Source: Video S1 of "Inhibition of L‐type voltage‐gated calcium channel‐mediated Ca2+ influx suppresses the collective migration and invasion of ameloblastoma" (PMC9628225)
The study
The authors work on ameloblastoma, a locally invasive tumour of the jaw. They use patient samples, primary tumour cells, the human ameloblastoma cell line AM-1 and a mouse xenograft to ask what L-type voltage-gated calcium channels do in cell migration and invasion.

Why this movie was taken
It is part of the test of channel activity in AM-1 cells. The cells were transfected with GCaMP7 (green, brighter when calcium rises) and stimulated with calcium chloride (0.6 mM in the text). Left panel, labelled "Ca2+": calcium stimulus alone. Right panel, labelled "Ca2+ w VPM": calcium stimulus with verapamil, an L-type channel blocker. Each panel has its own clock (h:min:s), from 0 to about 98 s on the right. The left panel is blank, without clock or label, in the last frame, probably because that recording is shorter. The moment of calcium addition is not stated, and there is no scale bar in the frames shown.

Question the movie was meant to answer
Does the calcium signal in AM-1 cells change when calcium is added to the medium, and does it differ in the presence of verapamil?

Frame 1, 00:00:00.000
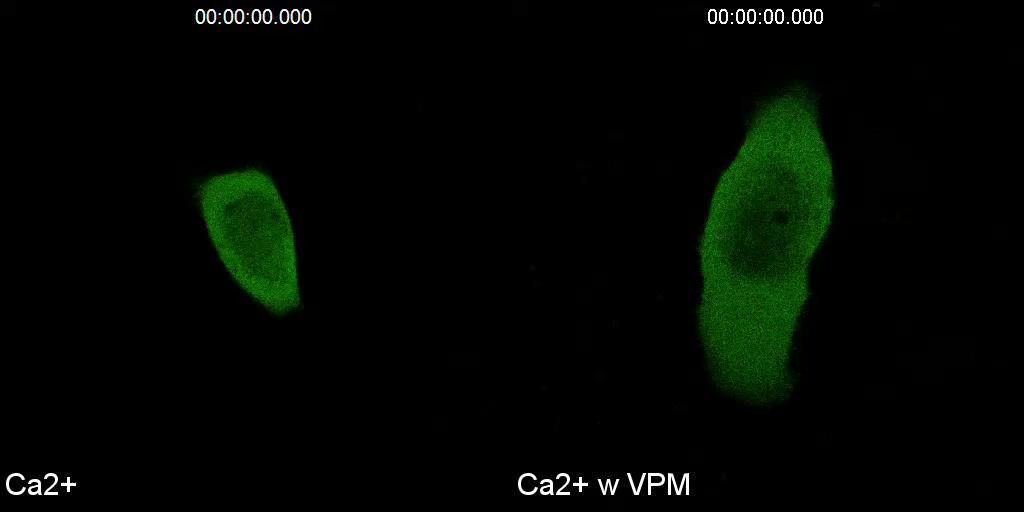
Each AM-1 cell, an epithelial tumour cell, is holding its cytosolic calcium far below that of the medium, as living cells generally do (about 100 nM against roughly millimolar outside), by pumping it out across the plasma membrane and into the ER. That steep gradient means any calcium channel that opens lets ions rush in. L-type channels classically open on depolarisation; whether they conduct in these non-excitable cells is what the experiment probes, by raising external calcium with or without verapamil, which blocks the L-type pore. Store-operated and other channels could also admit calcium, so the verapamil cell matters as the comparison.

Both cells now look to be at baseline: GCaMP7 gives a moderate, even cytoplasmic signal, with no bright rim beneath the membrane, local hotspot or wave. The nucleus is dimmer in both, probably because the sensor is largely kept out of it rather than because nuclear calcium is low; the small dark spot in the verapamil cell's nucleus is probably a nucleolus. That cell is larger, elongated and slightly dimmer, but sensor expression varies between transfected cells, so each must be judged against its own start. One frame cannot show whether calcium has already been added.

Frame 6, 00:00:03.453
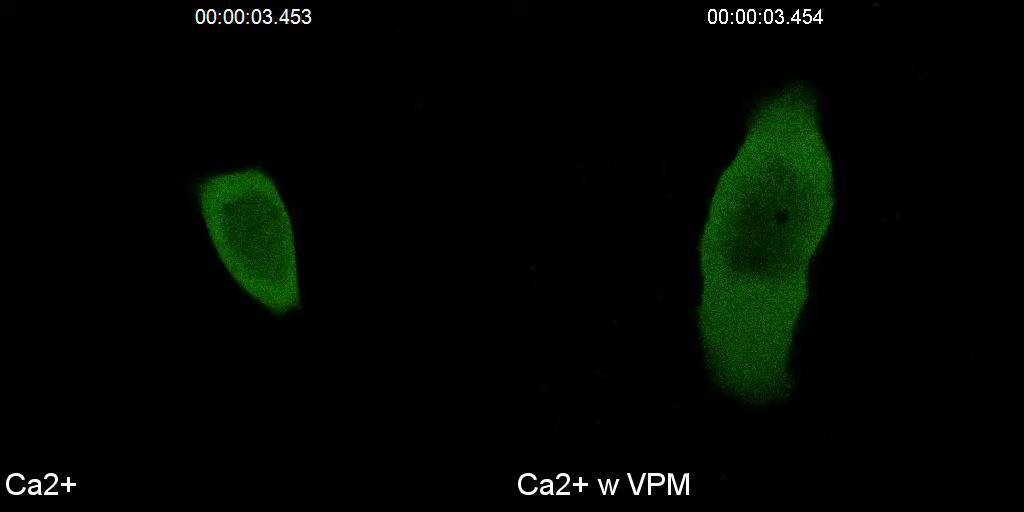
Both AM-1 cells are probably still holding cytosolic calcium near rest, although their GCaMP7 signal is slipping. Over these three and a half seconds it falls by about a tenth in the unblocked cell and slightly less in the verapamil cell, in cytoplasm and nucleus alike, with no spark, rim or wave. A shared, even loss right after scanning starts most simply fits bleaching or photoswitching of the sensor; calcium falling at the same moment in two separate recordings is a less likely reading. Leak into each cytosol and pumping back out therefore appear close to balance, with or without verapamil, but brightness is not yet a settled baseline.

GCaMP7-type sensors generally respond within a fraction of a second, so a large entry of calcium would probably have shown at this sampling of just under one second; a small or purely local entry beneath the membrane could still be missed, especially under a falling signal. Either calcium has not yet reached the cells, or it has and few channels are open. The lack of a rise in the verapamil cell says nothing yet about L-type channels, because there is no response to block.

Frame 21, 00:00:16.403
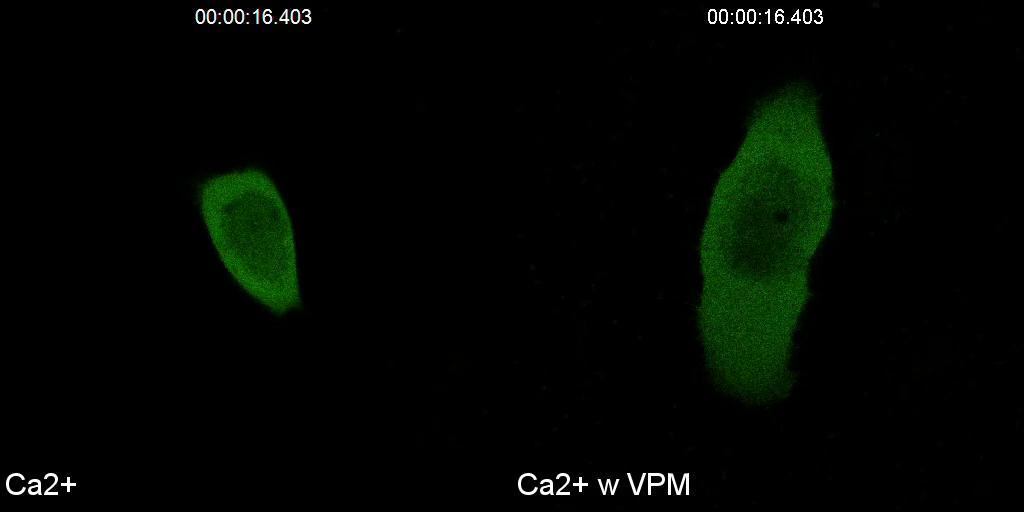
The unblocked AM-1 cell may be letting its cytosolic calcium creep up slightly, while the verapamil cell shows no rise. In the unblocked cell GCaMP7 goes on sinking until about 9 s, then turns and climbs by roughly a tenth by 16 s, still below its starting brightness. Cytoplasm and nucleus rise together and the cell's outline holds, so calcium equilibrated through the nuclear pores would fit, with leak a little ahead of pumps and exchangers. The change is small, and a slight focus or illumination drift in that recording could also produce it; there is no wave or bright submembrane rim.

The verapamil cell fades by several percent more and levels off. That is most simply continued bleaching, although a small fall in resting influx would look the same. Neither cell changes its outline, so nothing suggests contraction or swelling that would concentrate or dilute the sensor.

Spontaneous calcium oscillations with periods of a few seconds are unlikely here, though slower ones remain possible. Without a known addition time, neither the small climb nor the blocked cell's lack of one can be tied to added calcium, and verapamil's effect remains untested.

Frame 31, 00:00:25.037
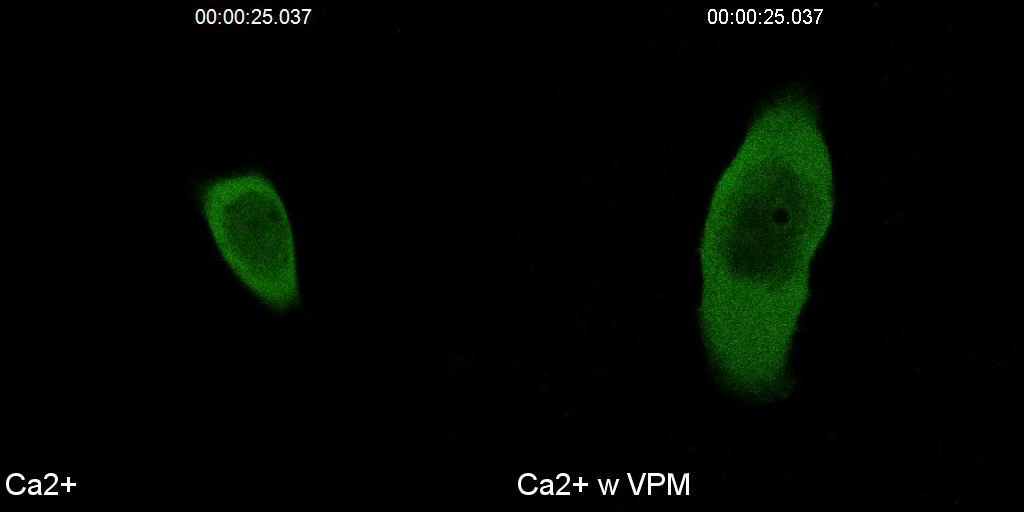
The unblocked AM-1 cell's cytoplasm brightens slowly between 16 and 25 s, by about a tenth overall and most at its broad end, while its nucleus stays level. This could be a small calcium entry, but a genuine rise would usually reach the nucleus too. The cell's margins soften and draw in by several percent over the same seconds and a small dark spot, probably a nucleolus, stands out, so a gradual move to a higher optical section through thicker cytoplasm explains much of it.

The verapamil cell's cytoplasmic GCaMP7 signal holds until a little before 24 s, then steps up within two scans. At 24.2 s the increase appears in one half of the cell before the other, as if something moved while the scan was passing; at 25 s it covers both ends. Calcium entry through a route verapamil does not block is possible, but the tapered ends fade, the nucleolus sharpens and the nucleus barely brightens, which favours a sudden change of section. The steps differ in speed between the recordings. Adding the calcium solution may have disturbed focus, but that is a guess. L-type entry is still not demonstrated.

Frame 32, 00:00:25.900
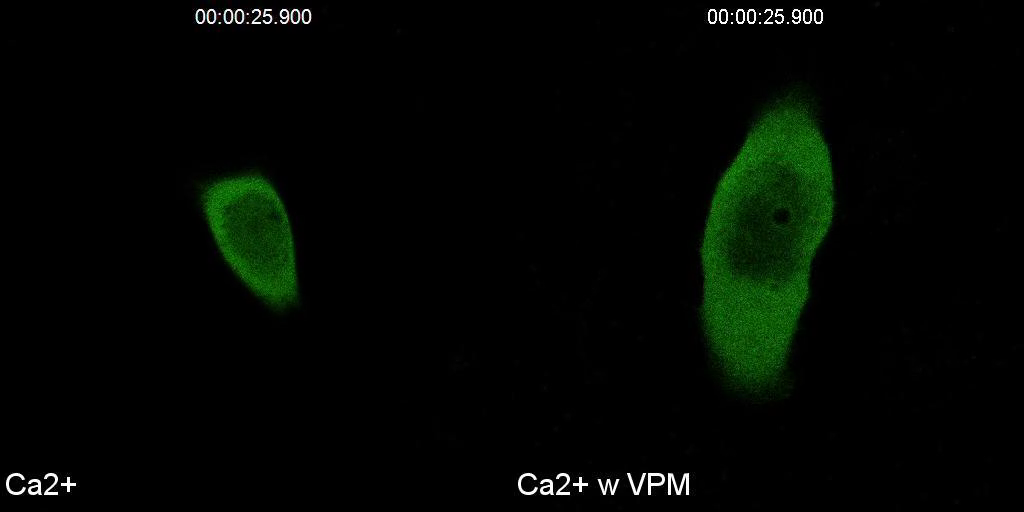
Neither AM-1 cell shows a clear new calcium rise over this 0.9 s. In the verapamil cell, cytoplasmic GCaMP7 keeps the modest step seen at 25 s and may be marginally brighter, while the nucleus stays dim, so its border and the nucleolus stand out more sharply. Calcium usually passes through nuclear pores within about a second, so a genuine cytosolic rise should have begun to brighten whatever sensor lies in the nucleus. Its failure to follow favours a continuing change in optical section over calcium entry, although a sensor-poor nucleus could hide a small rise.

The cell without blocker stays near its earlier level in both compartments, with no wave or submembrane rim. L-type channels there are either still mostly closed or admitting too little calcium to outpace the pumps, if the added calcium has arrived at all. Verapamil's effect therefore remains untested.

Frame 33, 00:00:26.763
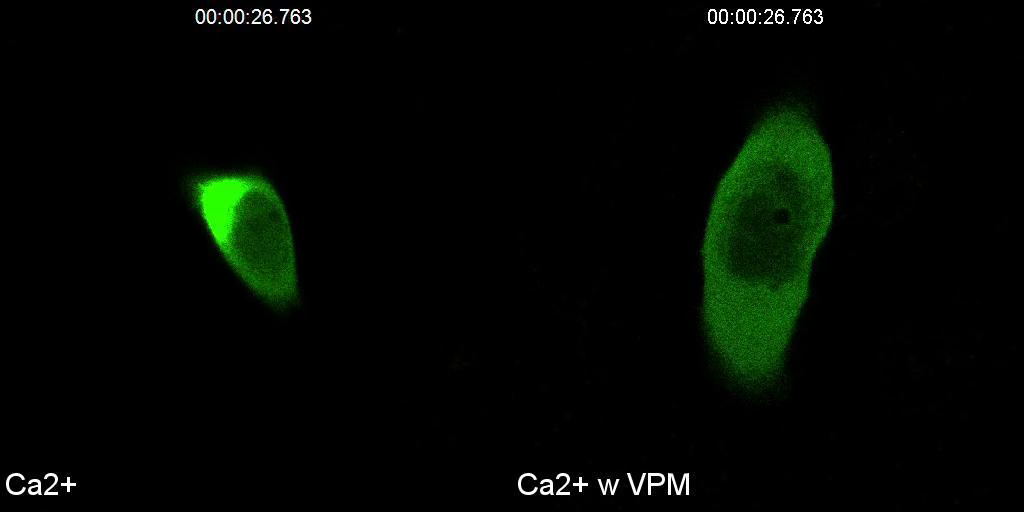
Cytosolic calcium in the unblocked AM-1 cell has surged at one end. Within 0.9 s, GCaMP7 saturates in the cytoplasmic wedge between the broad end's corner and the nucleus, while the opposite flank and tapered end stay near rest. Both levels occur in the same scan lines, so the asymmetry is real and looks like the start of a calcium wave. The sharp edge along the dim nucleus suggests that calcium has not yet passed the nuclear envelope.

Channels clustered at that corner, L-type among them, could have opened, or added calcium may have arrived there first. Alternatively, the ER may have released its store, perhaps through a calcium-sensing receptor and IP3, or by amplifying a small entry. Saturation hides where the surge began.

The verapamil cell shows no such surge. Its cytoplasm keeps the step seen at 25 s, most strongly away from the nucleus, while its nucleus stays flat and its ends remain faded, so a changed optical section is still the better explanation than sustained entry. The contrast fits L-type involvement, but the blocked cell may simply respond later.

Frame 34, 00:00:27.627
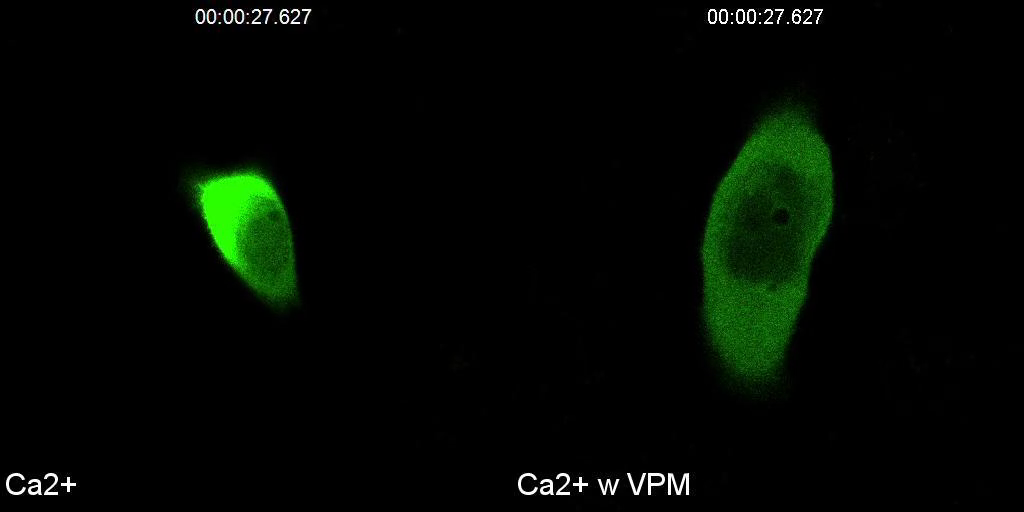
Calcium is spreading through the unblocked AM-1 cell as a front. Over 0.9 s, saturated GCaMP7 extends from the first corner across the broad end to the opposite shoulder and further down the near flank, while the tapered end stays close to rest. The side of the nucleus facing the front now has an intermediate rim, and its interior is brighter, so calcium is probably starting to pass the nuclear pores; some haze from cytoplasm above or below could add to this.

Channels opening evenly over the membrane would have brightened the whole margin together. The ordered spread instead favours a local source, either clustered channels or ER release. The distance covered is short enough for diffusion from continuing entry, so relay by calcium-induced release is possible but not required.

The verapamil cell shows no front or hotspot. Its cytoplasm is still brighter than at rest, by about a tenth at one end and two fifths at the other, but the nucleus is unchanged and the ends stay faded, as expected of a shifted section. The contrast remains consistent with L-type involvement, though a delayed response, a small rise hidden by the shift, or a difference between individual cells is not excluded.

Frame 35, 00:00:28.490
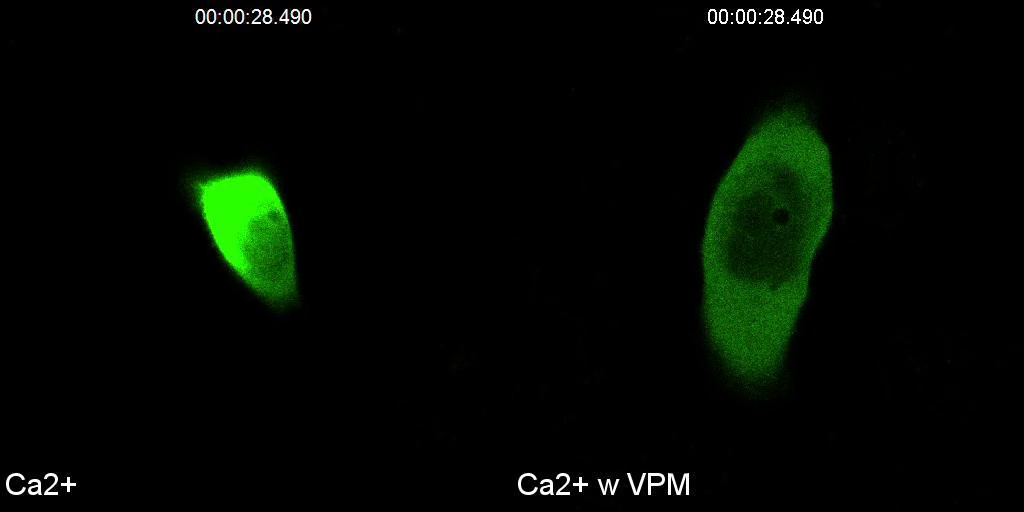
Calcium in the unblocked AM-1 cell is still spreading from the broad end, more slowly along the flank, and its main advance is now into the nuclear region. The intermediate rim seen 0.9 s earlier on the side of the nucleus facing the source has saturated, up to the small dark nucleolus, and the interior behind it has brightened by about half. Calcium is probably passing the nuclear pores and binding sensor inside, although bright cytoplasm lapping over the nucleus could give the same picture.

Along the near flank the front has gained about half the distance it covered in the scan before, and the tapered end remains far dimmer. In other cells, regenerative waves often travel at 10–30 µm/s at a fairly constant speed; without a scale bar the speed here cannot be compared, but a front that slows as it goes fits a persistent local source spreading by buffered diffusion against pumps, and weakens the case for ER relay. That source could still be entry or local ER release.

The verapamil cell keeps its shifted, brighter cytoplasmic section over an unchanged nucleus, with no surge, so the contrast continues without excluding a later response.

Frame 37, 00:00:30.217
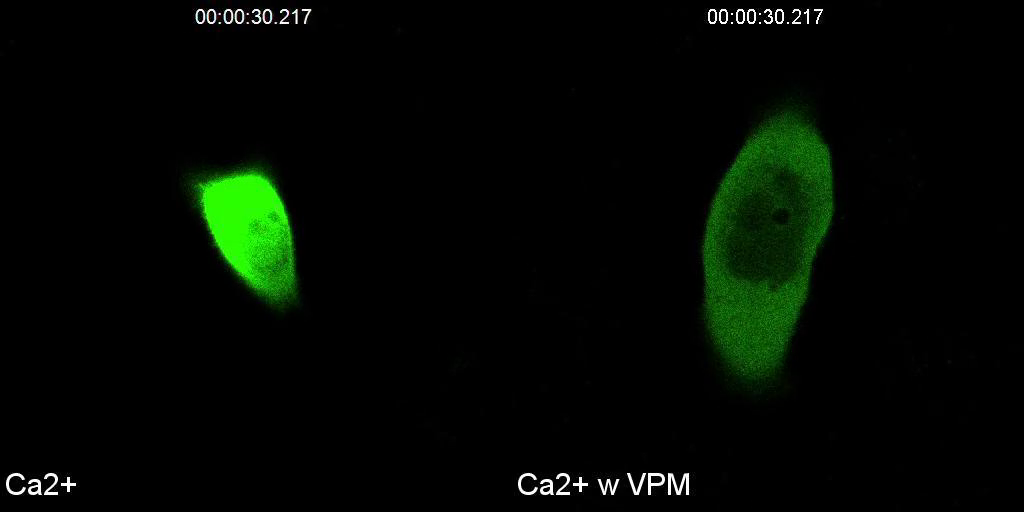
Calcium in the unblocked AM-1 cell is now filling the nucleus and reaching the tapered end. Over 1.7 s, nucleoplasmic GCaMP7 brightens progressively from the source-facing side, leaving two small dark spots, probably nucleoli that exclude the sensor. Overlying bright cytoplasm would tend to veil such spots, so their emergence as the surroundings brighten favours calcium entering through the nuclear pores and binding sensor inside, settling much of the earlier doubt.

The saturated zone also creeps along the near flank beside the nucleus, and the tapered end, long near rest, brightens without saturating. Calcium delivery therefore still appears to exceed clearance about 3.5 s after onset, although redistribution of calcium already inside could contribute, and saturation hides whether the source is weakening. The graded, slow spread again fits buffered diffusion from one end, without separating membrane entry from ER release.

The verapamil cell shows no surge; its cytoplasm stays brighter than before 24 s over a flat nucleus, still best read as a shifted section. The difference persists as a comparison of single cells.

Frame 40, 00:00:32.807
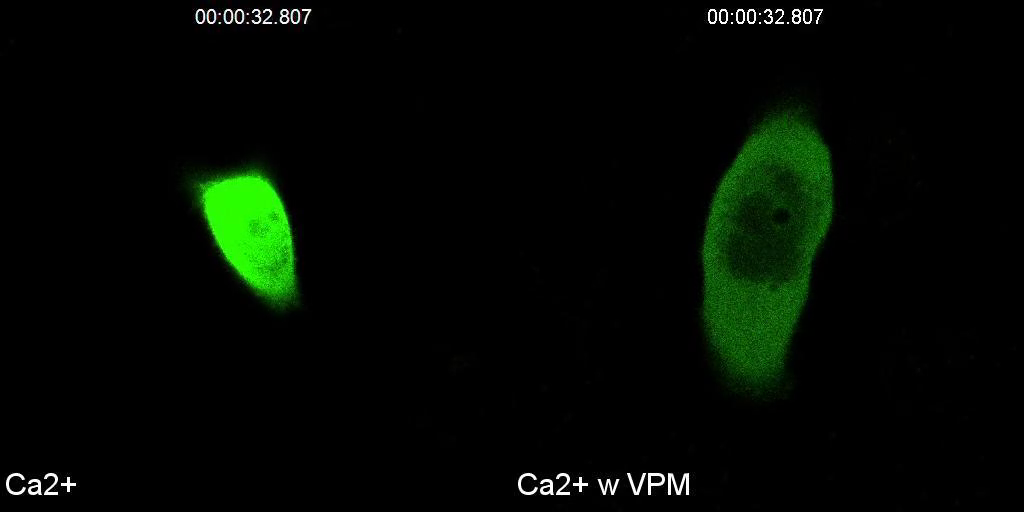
The unblocked AM-1 cell is approaching a cell-wide calcium rise, with the cytoplasm farthest from the source catching up last. Over 2.6 s, GCaMP7 saturates in the source-facing part of the nucleus, nears saturation along the near flank and in most of the far nucleus, and rises by about a third in the tapered end, which is still the dimmest region and does not saturate. The nucleoplasm has therefore probably filled from the source side faster than calcium reached the distal tip, so the nuclear envelope has not been a strong barrier on this time scale. The two presumed nucleoli remain dark, as expected if they exclude the sensor.

The broad end remains saturated, but the total signal is levelling off by about 32 s, five seconds after onset. Supply may thus be coming into balance with pumps and buffers, the sensor itself being one buffer, while calcium redistributes from the broad end to the tip. Entry and ER release remain unresolved.

The verapamil cell still shows no surge in its shifted section, making a delay of only a few seconds a less likely explanation for the contrast.

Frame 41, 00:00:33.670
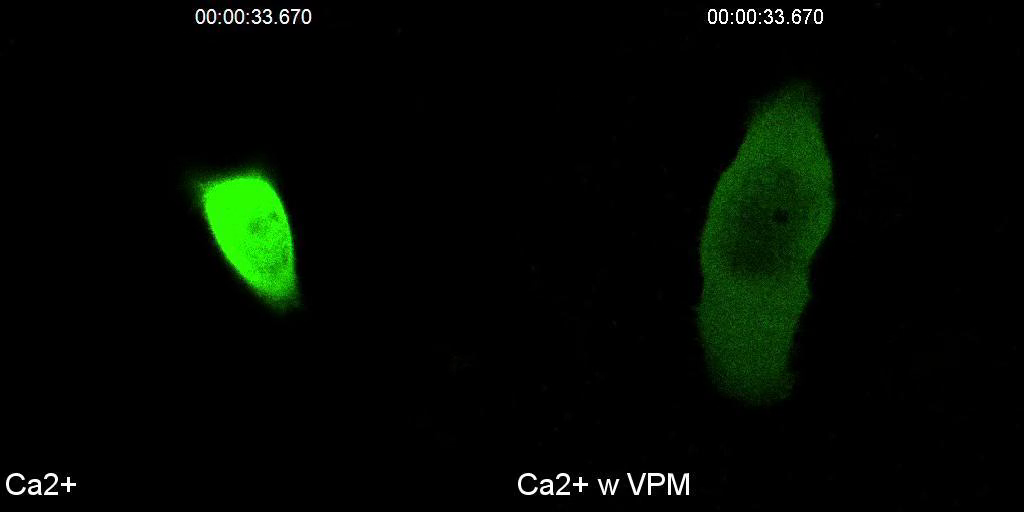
The unblocked AM-1 cell is at its turning point: calcium is still reaching its tapered end while the first decline shows elsewhere. Over 0.9 s, GCaMP7 rises a few percent in the tapered end, but slips slightly across the middle and far nucleus, and the saturated area shrinks a little. Calcium already inside is probably still spreading from the saturated broad end, while overall supply no longer clearly exceeds clearance about seven seconds after onset.

The verapamil cell's cytoplasm dims, but probably not because its calcium fell. The brightening present since 25 s disappears in a single scan, down to its earlier level; its tapered ends reappear and widen, and its nuclear border blurs, while the nucleus keeps its brightness. Crawling epithelial cells generally extend over tens of seconds to minutes, and calcium clearance would fade over several scans and involve the nucleus. The optical section has more likely dropped back toward the spread base of the cell, which strengthens the focus explanation for the 25 s step. Small calcium changes in this cell during those nine seconds cannot be judged, but a surge like its counterpart's would still have shown, and none did.

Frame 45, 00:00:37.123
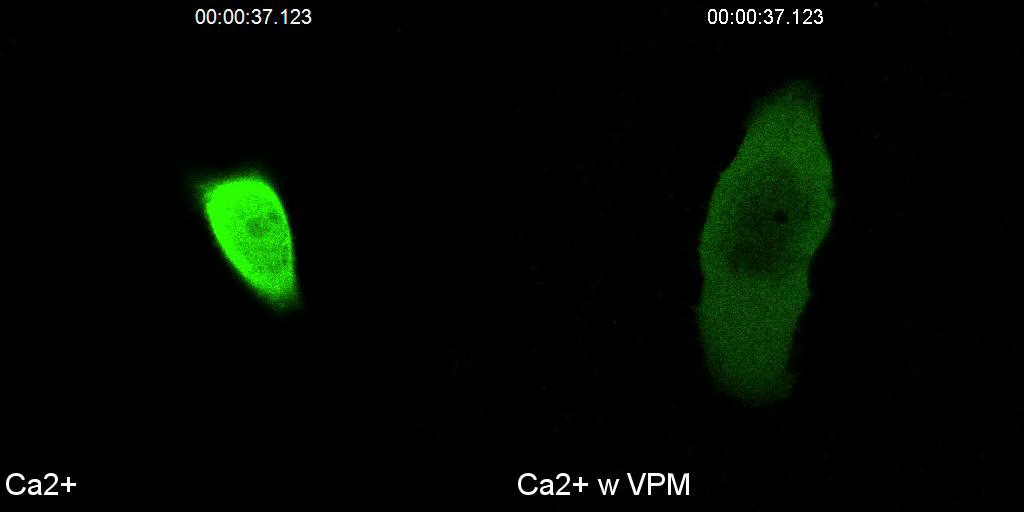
The unblocked AM-1 cell is now past its calcium peak, except perhaps at the tapered end. Over 3.5 s, GCaMP7 in the source-facing part of the nucleus falls out of saturation and the far part dims by about a tenth, so the whole nuclear outline reappears and the larger presumed nucleolus stands out. The source-facing part stays the brighter one, so the nuclear gradient has not gone. The tapered end edges up and then levels, while the near flank slips slightly. Supply has therefore probably weakened, with pumps and exchangers at the plasma membrane and ER getting ahead about ten seconds after onset, while calcium inside still spreads toward the tip. A source still at full strength should have kept the near nucleus saturated.

The broad-end cytoplasm remains mostly saturated, which hides much of any decline there and leaves open whether entry or ER release has stopped. A shift in focus toward mid-nucleus could contribute by removing bright overlying cytoplasm.

The verapamil cell stays near baseline, with no delayed surge.

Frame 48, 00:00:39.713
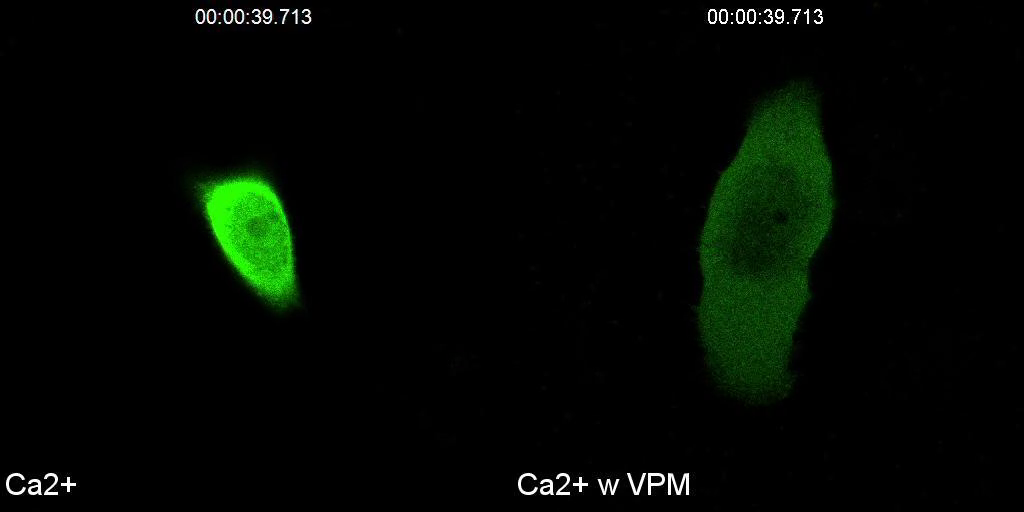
The unblocked AM-1 cell is now clearing calcium faster than it is supplied, most visibly in the nucleus. Over 2.6 s, nucleoplasmic GCaMP7 falls by about 13% on both the source-facing and far sides, leaving a dimmer nucleus with a sharp border, still somewhat brighter toward the source. The near flank and the tapered end, which never saturated fully, dim by about 5%. Nuclear calcium generally drains back through the pores to pumps and exchangers in the ER and plasma membrane, so the nuclear fall suggests that cytosolic calcium is falling too, with saturation still masking it at the broad end. The smaller presumed nucleolus loses contrast, so a slight focus change may contribute, but the wider dimming supports real recovery.

If external calcium remains raised, supply has probably been curtailed. L-type channels undergo calcium-dependent inactivation in other cells, but a depleting ER store would look similar.

The verapamil cell stays near baseline, now about 13 s after its counterpart's onset.

